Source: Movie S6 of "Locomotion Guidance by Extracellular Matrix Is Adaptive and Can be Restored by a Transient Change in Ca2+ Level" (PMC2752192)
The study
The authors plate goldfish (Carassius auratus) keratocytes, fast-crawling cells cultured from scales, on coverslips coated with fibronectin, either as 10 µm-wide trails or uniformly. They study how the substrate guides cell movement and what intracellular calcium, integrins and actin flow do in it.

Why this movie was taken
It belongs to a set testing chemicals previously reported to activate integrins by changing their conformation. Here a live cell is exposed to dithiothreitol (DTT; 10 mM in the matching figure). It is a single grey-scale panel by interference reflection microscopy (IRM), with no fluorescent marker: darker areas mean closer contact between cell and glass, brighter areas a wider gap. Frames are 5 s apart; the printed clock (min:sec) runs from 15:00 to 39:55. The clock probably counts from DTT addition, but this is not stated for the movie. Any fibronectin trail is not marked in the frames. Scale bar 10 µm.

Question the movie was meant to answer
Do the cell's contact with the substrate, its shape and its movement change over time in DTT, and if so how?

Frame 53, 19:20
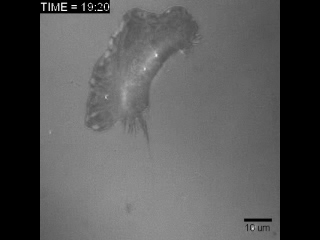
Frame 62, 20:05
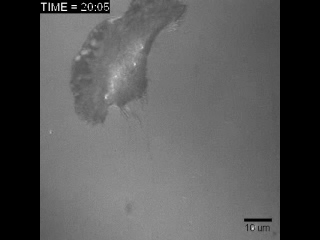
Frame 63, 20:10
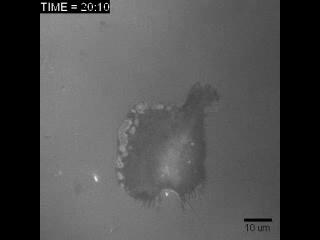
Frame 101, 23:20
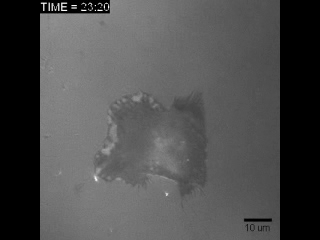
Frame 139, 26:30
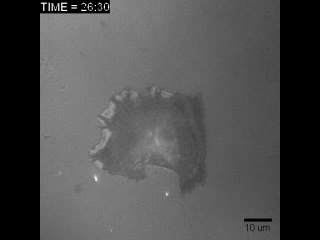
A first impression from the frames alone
The rear was arrested piece by piece along one line, then close contact filled a strip with fixed parallel edges. Frames: the lower rear stopped at about 19:25 and the next part at about 19:40 on the same line. The upper wing, which still reached past that line at 20:10, was drawn in until its edge also ended there by about 22:45. Close contact then widened forward to about 10 µm by about 25:00 and stopped, although the cell above kept deforming. Inference: membrane trimmed to one line and contact filling to a second fixed line suggest an adhesive strip, perhaps the 10 µm trail used in the study. The slow filling, over minutes after the halt, is less easily explained by a pre-existing strip alone and may report gradual adhesion strengthening, possibly DTT-related.

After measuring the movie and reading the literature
Cell rear stops on printed fibronectin trail
One fish skin cell crawling in DTT caught its rear on the far edge of a 10 µm fibronectin trail, and its close contact then widened back across that trail over about five minutes, to about the depth its front had already reached there on first crossing.

The observation holds, in one cell. Cause and drug dependence cannot be tested: there is no untreated IRM movie and no DTT on uniform fibronectin.

After correcting two stage moves and uneven light, the rear stops on one vertical line, lower rows first, and its fitted edge stays at 203-207 px from frame 66 to 290. The wing beyond the line shrinks from 16.5 µm2 to nothing by 21:45, a minute earlier than described. The close-contact band widens from about 4 to 9-10 µm by 25:00. Its inner edge is fixed only in the lower rows; higher up it wanders by several pixels, which weakens 'two fixed parallel edges'.

The adhesive-strip reading is right. The paper's Fig. 2D draws the 10 µm trail over the band. The movie also shows it: the advancing lamella had darkened the same strip 2.0-3.2 min before the rear arrived, in 5 of 5 row bands that could be timed, and its front paused near the line where filling later stopped.

That slow filling shows gradual adhesion strengthening is not supported as the main cause. Contact in the inner strip reached 0.727-0.790 of background on first crossing, was mostly lost around the stage move, and was 0.764-0.822 at frames 158-164. In 0 of 9 row bands was it then darker than at first crossing. Against this, later minima went slightly deeper in 5 of 9 inner and 3 of 9 outer row bands, so late strengthening is open. Two particles moved with the filling edge, one nearly as far and one about half as far; a third wandered. Cell-body movement off the trail is thus a plausible but untested driver.

A similar sequence occurs in the one MnCl2 cell: straight rear, contact widening to 6.0-7.3 µm in 3 of 4 rows, and return to earlier contact in 3 of 4. The fourth row failed because the rear was leaving. In Fig. 2A one mock-treated cell's rear also appears to lie along a trail edge briefly, so the alignment itself may need no drug. The clock probably hides a short gap at the 62-63 stage move.

The paper reports stable adhesion to the trail and increased IRM darkness; only edge timing and recontact are added. The nearest other opened paper, PMC3086868, follows keratocytes across adhesion boundaries without drugs. Searches gave no exact match. Interest is low.

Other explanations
1. Gradual DTT-driven adhesion strengthening. For: widening takes about 5 min; a similar one in MnCl2; later minima are deeper in 5 of 9 inner row bands. Against: 0 of 9 are darker than first contact at frames 158-164. All of the movie is already at 15 min or later on the clock, so strengthening before first crossing is untested. Main cause 0.15; contributor, especially after 29:00, not excluded.

2. Ordinary rear pinning and recontact at a trail edge, without any drug. For: in Fig. 2A one mock-photolysis cell's rear appears to lie along the trail edge at 0:30 and to have left by 1:10 (by eye, four stills). That speaks against drug dependence of the alignment itself; the long hold may still be drug-related. Compatible with the best explanation; about 0.4 that it accounts for alignment and recontact.

3. A band with no trail. Against: Fig. 2D, and the front found the strip first. About 0.02.

4. Focus, light or stage artefact. Against: band continuous after registration; background beside it 0.99-1.00. About 0.01.

5. IRM darkness reporting thickness or cell contents. Possible for the bright body zone, unlikely for the sharp straight band. About 0.05.

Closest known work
PMC2752192 (source; opened as passages and a 12,000-character section): same cell, trail and adhesion to it reported. Left as new: edge timing and the return of the same pixels to first-crossing depth, in one DTT cell.
PMC3086868 (opened as passages): nearest other paper; keratocytes crossing between regions of different adhesion strength, with shape and speed followed as leading and trailing edges cross; large adhesions at the rear at high adhesion. No drug, 10 µm stripe or IRM band in the passages read.
PMC5039689 and PMC8918985 (search abstracts only): keratocyte rigidity response; IRM of keratocyte sheets. Neither abstract describes arrest at a trail edge.

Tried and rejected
Cell cross-correlation for the stage jump (83, 55 px) was rejected because the cell itself changes; two static particles agree on about 98, 61 px. Sigmoid fits of the inner edge failed in several rows, so threshold widths were used. The first S5 width measure failed on the illumination gradient and was redone. Bright-zone centroids and peaks were noisy and not monotonic. My first draft used one row band for the same-pixel test; it was extended to 9, which kept the result to 29:00 but revealed later deepening. My earlier lead time of 3-5 min was wrong; it is 2.0-3.2 min. Rear arrival could not be timed in 4 of 9 row bands.

